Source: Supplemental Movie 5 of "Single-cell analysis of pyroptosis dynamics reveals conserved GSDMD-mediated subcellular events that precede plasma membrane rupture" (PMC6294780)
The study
The authors trigger pyroptosis, a lytic form of cell death driven by inflammatory caspases, in primary mouse bone marrow-derived macrophages through different inflammasomes, and film single cells by spinning disk confocal microscopy.

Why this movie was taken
It follows phosphatidylserine staining in a macrophage (B6Nlrp1b+ mouse) given FlaTox, a toxin that delivers bacterial flagellin into the cytosol and activates the NAIP5/NLRC4 inflammasome. Left: transmitted light (DIC). Right: fluorescence, maximum intensity projection of a z-stack (5 or 8 planes, 2 µm apart). Green should be Annexin-V–FITC, which binds phosphatidylserine; the images cannot separate inner from outer membrane staining. Red should be propidium iodide (PI), a DNA dye kept out of cells with an intact plasma membrane. Both dyes are in the medium. One frame every 3 min; the printed clock runs from 00:00 to 03:00 (h:min), zero being the start of imaging, when FlaTox was added. Scale bar 10 µm.

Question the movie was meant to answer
Does Annexin-V staining change after FlaTox, and when does any change occur relative to any PI staining?

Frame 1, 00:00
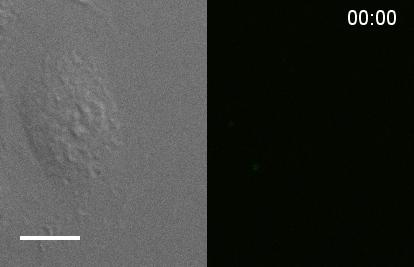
This macrophage is alive with its plasma membrane intact, at the moment FlaTox is added. It lies spread on the substrate, and its granular centre, roughly 20 µm long, fits a body crowded with vesicles and organelles; the thin lamella around that centre gives too little contrast to show where the cell ends. PI gives no visible nuclear signal, so the membrane still excludes it. Annexin-V is almost absent, as expected while flippases keep phosphatidylserine on the cytosolic leaflet, out of reach of a protein in the medium. Two very faint specks near the edge of the granular centre could be debris or small patches of exposed lipid; they make a baseline for later frames.

From other work, FlaTox enters by endocytosis, and its protective antigen pore passes the flagellin fusion into the cytosol. NAIP5 binds flagellin and nucleates NLRC4, which activates caspase-1. Caspase-1 cleaves gasdermin D, whose N-terminal fragments form pores in the plasma membrane. None of this is visible yet.

The experiment asks in what order the barriers fail. Annexin-V (about 36 kDa) can bind lipid scrambled to the outside or enter a ruptured cell and bind the inner leaflet, whereas the much smaller PI needs only a modest opening to reach nucleic acids. Timing against PI will therefore help interpret any Annexin-V staining.

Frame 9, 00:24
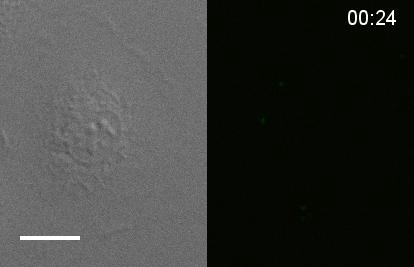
The macrophage is still alive and actively remodelling its edge 24 minutes into FlaTox exposure, with no visible sign of lysis. Its margin folds and retracts from frame to frame, with ridges that look like ruffles at 00:03 and 00:21, and the outline becomes somewhat more compact without a sustained collapse or swelling. Such movement needs working actin and ATP, and macrophages ruffle like this without toxin, so it need not be a response to FlaTox. A rounded outline holding a few prominent bodies, probably the nucleus and its nucleoli, persists throughout.

PI still gives no nuclear signal, so there is no detectable breach to the dye. Annexin-V remains limited to a few faint specks that change place and come and go; this argues against stable exposed-lipid patches and favours debris or vesicles on or near the cell. Toxin uptake, NAIP5/NLRC4 assembly and caspase-1 activation could be under way, but nothing here reports them; if gasdermin D pores exist, they have not yet produced a detectable loss of the barrier.

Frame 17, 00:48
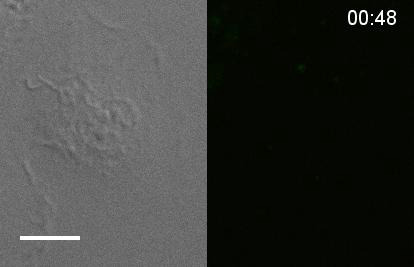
The macrophage remains alive and motile, with no detectable membrane failure 48 minutes after FlaTox. Its surface keeps throwing up and losing folds. Between 00:45 and 00:48 it reshapes more strongly, extending a long ridge from one side, and folds lying over the nucleus partly hide its outline and prominent bodies, although they can still be traced. Actin-driven ruffling probably explains this; early injury is less likely while the nucleus keeps its size. Transient ridges well beyond the granular centre suggest that a thin lamella spreads much farther than that centre, unless they belong to neighbours.

PI still does not mark the nucleus. Annexin-V specks keep moving and vanishing, including a brighter one away from the cell body at 00:39, so they are probably drifting debris or vesicles. At 00:48 a faint Annexin-V haze appears near a granular neighbour at the field's corner, possibly that cell beginning to stain; later frames must confirm it.

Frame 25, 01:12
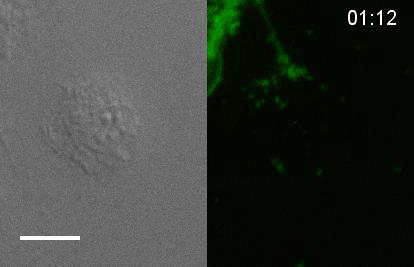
The neighbour at the corner is now clearly Annexin-V positive, confirming that the haze at 00:48 was the start of its staining. By 00:51 Annexin-V marks scattered patches across its side of the field, then brightens steadily, while the outlying patches gather into clumps and a thin strand. That membrane is probably the neighbour's spread edge collapsing and leaving tethers and fragments. A smooth curved rim from 01:06 could be a ballooning membrane. No PI is visible, but the neighbour's nucleus may lie outside the field, so this cannot settle the order of the two dyes, nor separate scrambled lipid from inner-leaflet access.

The central macrophage lags behind: its body is unstained and PI-negative. Its prominent bodies stand clear again, so the folds that covered them at 00:48 were probably ordinary ruffling. Ridges still form nearby at 01:09; their absence at 01:12 is a single frame. Annexin-V clumps overlapping its near margin seem to extend from the neighbour's debris, though local staining of its own edge remains possible.

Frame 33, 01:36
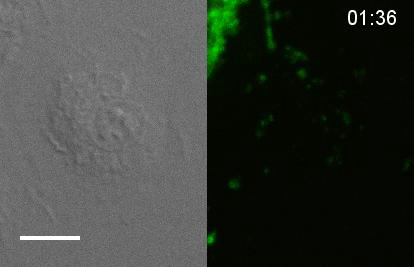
The central macrophage is still alive and ruffling at 01:36. Ridges keep forming at its margin and well beyond it, its nuclear outline and prominent bodies are sharp again, and PI does not mark the nucleus. Any inflammasome signalling has therefore not detectably opened its membrane to the dye.

The Annexin-V-positive material overlapping it is being dispersed. From 01:15 the clump separates from the neighbour's strand, then breaks into smaller puncta, and by 01:33 to 01:36 these lie around much of the granular centre, while the strand shortens. The macrophage's moving lamella is probably carrying fragments of its neighbour inward, perhaps as a start to engulfing them. Patchy lipid exposure or shed vesicles of its own remain possible, but its margin has no continuous Annexin-V outline.

The neighbour stays brightly stained. Its smooth rim persists to about 01:27 and is gone by 01:36, so the ballooned membrane, if that is what it was, probably collapsed or retracted. Its visible part still shows no PI.

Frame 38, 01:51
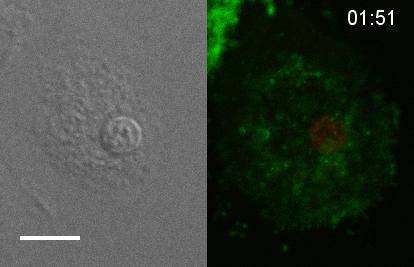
The macrophage's plasma membrane barrier fails in this interval, and the cell abruptly stops moving. It still throws up folds at 01:42. By 01:45 its body carries none, its cytoplasm is coarsely granular, and its nucleus has contracted from about 8 to 6.5–7 µm into a sharply round body with prominent nucleoli. From then on its granules hold their places between frames. In other mouse macrophages, movement also stops as gasdermin D pores let dye in [PMC5682879]; ion and water fluxes with actin breakdown could explain both the arrest and the nuclear contraction, though the pores are not reported here. One ridge still moves along the cell's border at 01:51, probably on another cell.

A faint Annexin-V haze appears along one edge at 01:45, with at most a trace of PI over the nucleus. By 01:48 PI clearly marks the nucleus and Annexin-V covers the cell; both brighten by 01:51. The two barriers thus fail nearly together. PI enters pyroptotic macrophages later than a smaller dye does [PMC5682879], so Annexin-V's slight lead need not precede pores; early lipid scrambling and inner-leaflet access both remain possible.

Annexin-V now outlines a cell at least 30 µm across, and its edge runs where ridges formed at 00:03, 00:18 and 01:09, so those were probably its own lamella. The cell keeps this spread footprint, without visible ballooning so far.

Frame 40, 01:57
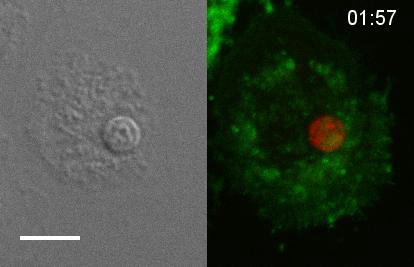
The dying macrophage keeps taking up both dyes, so its barrier has stayed open rather than resealing. PI roughly triples from 01:51 and fills a smooth, round nucleus, with one brighter spot that could be a nucleolus or dense chromatin. The nucleus shows no fragmentation; it is now about 6 µm wide, so most of its contraction came with the arrest of movement at 01:45.

Annexin-V brightens more modestly, by about half, and gathers into clumps around a dim granular centre, suggesting that membrane is collapsing into folds or vesicles as its actin support fails; labelled internal membranes could contribute. One clump condenses along an arc where Annexin-V-positive puncta already lay at 01:45, so it may include the neighbour's fragments. The cell keeps its spread footprint, and a faint Annexin-V border toward the neighbour suggests a lamella reaching beyond 30 µm. Continued staining cannot tell outer from inner leaflet.

A ridge along the cell's border changes shape between 01:51 and 01:54 and has almost faded by 01:57. The dead cell's own granules are nearly fixed by then, so the ridge probably belongs to another, living cell, though residual movement of this cell's margin is possible.

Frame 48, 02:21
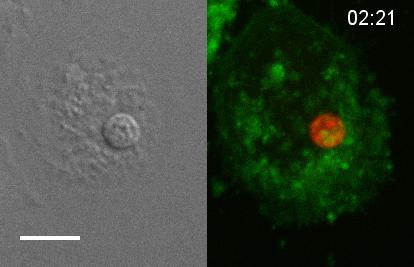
The dead macrophage is now a permeable, anchored remnant whose membranes rearrange slowly. The Annexin-V footprint barely moves, and its faint border toward the neighbour sharpens into a continuous outline. This supports my guess of a lamella beyond 30 µm: the cell spans nearly 40 µm along its long axis, with adhesions or residual cytoskeleton probably holding it flat. In other pyroptotic cells, too, swelling is minimal and the flattened cell stays attached [PMC5752838].

Inside, an elongated Annexin-V patch condenses by 02:06 into a compact body about 3 µm wide, which persists; a smooth body lies there in DIC by 02:18. It is probably membrane rounding into a vesicle or bleb, perhaps with neighbour fragments that lay there before the cell stained. Diffuse Annexin-V and small puncta partly fill the dim centre, consistent with the protein reaching internal membranes, though surface folds would project similarly.

PI rises by nearly half and levels off around 02:10, in an unfragmented nucleus that narrows only slightly; its bright spots could be nucleoli. Annexin-V levels off at about the same time. Annexin-V-channel signal over the nucleus grows in step with the membrane around it and is not brightest where PI is brightest. Simple bleed-through is therefore an unlikely sole cause, and membrane above or below the nucleus would suffice; Annexin-V inside the cell remains possible.

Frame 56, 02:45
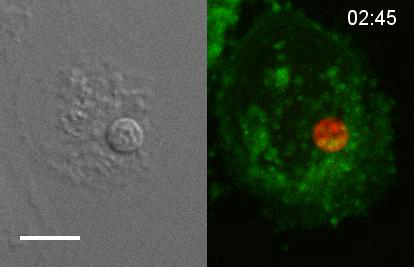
The dead macrophage has nearly stopped changing. It remains a permeable, anchored shell: the cell keeps its footprint, and nucleus and membranes shift together only slightly, which is drift. PI has roughly levelled off in a nucleus still about 6 µm wide and unfragmented, suggesting that dye binding is near equilibrium. Annexin-V signal still overlaps part of it.

Membrane reorganises on a small scale. The compact Annexin-V body becomes less round, with a dimmer rounded compartment beside it and a second small punctum nearby from 02:33. A patch on the opposite side of the granular centre from the nucleus resolves into a loop-like outline, and the far border becomes more beaded. Lipid sheets without cytoskeletal support are probably breaking into vesicles passively, although projection could stack separate membranes.

Beyond this remnant, a thin ridge changes shape, clearest at 02:36, where Annexin-V is absent. It is probably a living neighbour's lamella, supporting my earlier guess and suggesting that cells respond to FlaTox asynchronously.

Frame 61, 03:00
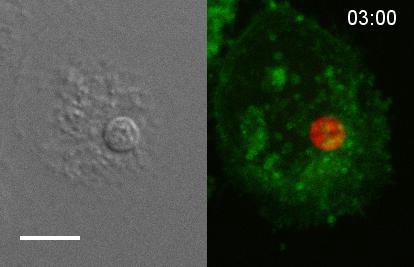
The dead macrophage has reached a near-steady end state: a permeable shell, still anchored to the substrate. PI no longer rises clearly in the round, unfragmented nucleus, still about 6 µm wide, and Annexin-V keeps the same footprint without signs of detachment. Residual change is local: the Annexin-V loop opposite the nucleus keeps its shape, while a clump beside it separates by 03:00, probably through passive membrane breakup, though slight focus changes could contribute.

A thin ridge sharpens at 02:48, shifts through 02:54 and then disappears, mostly where Annexin-V is absent. The opposite margin of the dead cell, where ridges formed in life, has stayed still since 01:45. That contrast strengthens the case for a living neighbour, although its cell body lies out of view.

Over the whole movie, this macrophage shows no sustained stage of whole-cell Annexin-V staining without PI: both signals arise around 01:45–01:48, at most about one frame apart. The earlier puncta over it, from 01:15, are Annexin-V-positive without PI, but they seem to come from the neighbour. The timing fits phosphatidylserine becoming accessible roughly as the membrane barrier fails, but lipid scrambling and Annexin-V entry remain unresolved.

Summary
FlaTox delivers flagellin to the cytosol, where, from other work, NAIP5/NLRC4 activates caspase-1 and gasdermin D pores open the plasma membrane. This movie shows only the outcome. Through 01:42 the central macrophage ruffles and excludes PI, so its actin works and its barrier holds. A neighbour begins staining with Annexin-V around 00:48, and fragments probably derived from it lie over the central cell by 01:36. At 01:45 the macrophage's ruffling stops and its granules freeze in place; its nucleus contracts from about 8 to 6.5–7 µm into a sharp round body, and a faint Annexin-V haze appears. By 01:48 PI marks the nucleus and Annexin-V covers the cell. Both signals strengthen until about 02:10 and then level off, with no sign of resealing. The corpse stays spread, nearly 40 µm long, with an unfragmented nucleus about 6 µm wide, while its membranes slowly clump, probably passively as cytoskeletal support is lost. By 03:00 it is nearly static. Loss of the barrier therefore takes minutes, after a delay of about 105 minutes.

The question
Yes, Annexin-V staining changes: it goes from scattered specks and puncta to the whole cell, beginning at 01:45–01:48, and PI enters the nucleus over the same interval. The movie answers the timing clearly to about one 3-minute frame: there is no sustained stage of whole-cell Annexin-V staining without PI, so access to phosphatidylserine is a late event, close to barrier failure. It answers the finer order only partly. At 01:45 Annexin-V is a faint haze and PI at most a trace. Annexin-V then reaches half its plateau at about 01:51 and PI at about 01:55, but PI enters pyroptotic macrophages later than a smaller dye [PMC5682879], and the dyes may differ in detection threshold and binding rate, so this lead does not show that lipid exposure comes before pores. Puncta over the PI-negative cell from 01:15 seem to be the neighbour's, though local exposure of its own lipid is not excluded. Frames 01:42 to 01:51 carry the evidence; 02:21 and 03:00 show that both signals persist. Scrambled outer lipid and inner-leaflet access remain indistinguishable, and this is one fully visible cell.

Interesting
1. Cells respond asynchronously: the neighbour stains about an hour earlier, and a ridge still moves beside the corpse until about 02:54, while the corpse's opposite margin, which made ridges in life, has been still since 01:45. Toxin uptake or inflammasome threshold could vary between cells. The lag is clear; the cause is uncertain, and the ridge probably belongs to a living neighbour. Tracking many cells with labelled toxin and an ASC-speck or caspase-1 reporter would test this.

2. Annexin-V-positive fragments disperse over the living macrophage from 01:15 to 01:36, perhaps an attempt to engulf its neighbour's debris. Confidence is low, since drift or its own shed vesicles could look the same; in the companion movie of lethal-toxin pyroptosis, puncta also lie over a cell for several minutes before its PI appears. Differently labelled membranes in mixed cells, with a pH-sensitive dye, would separate these.

3. The nucleus contracts abruptly as movement stops, when PI is at most a trace. Loss of ion gradients or of cytoskeletal pull on the nucleus could cause it. The contraction is clear, though its width in life is approximate; the cause is a guess. A nuclear-envelope marker with faster imaging and a smaller pore-permeant dye would show whether it follows the first pores.

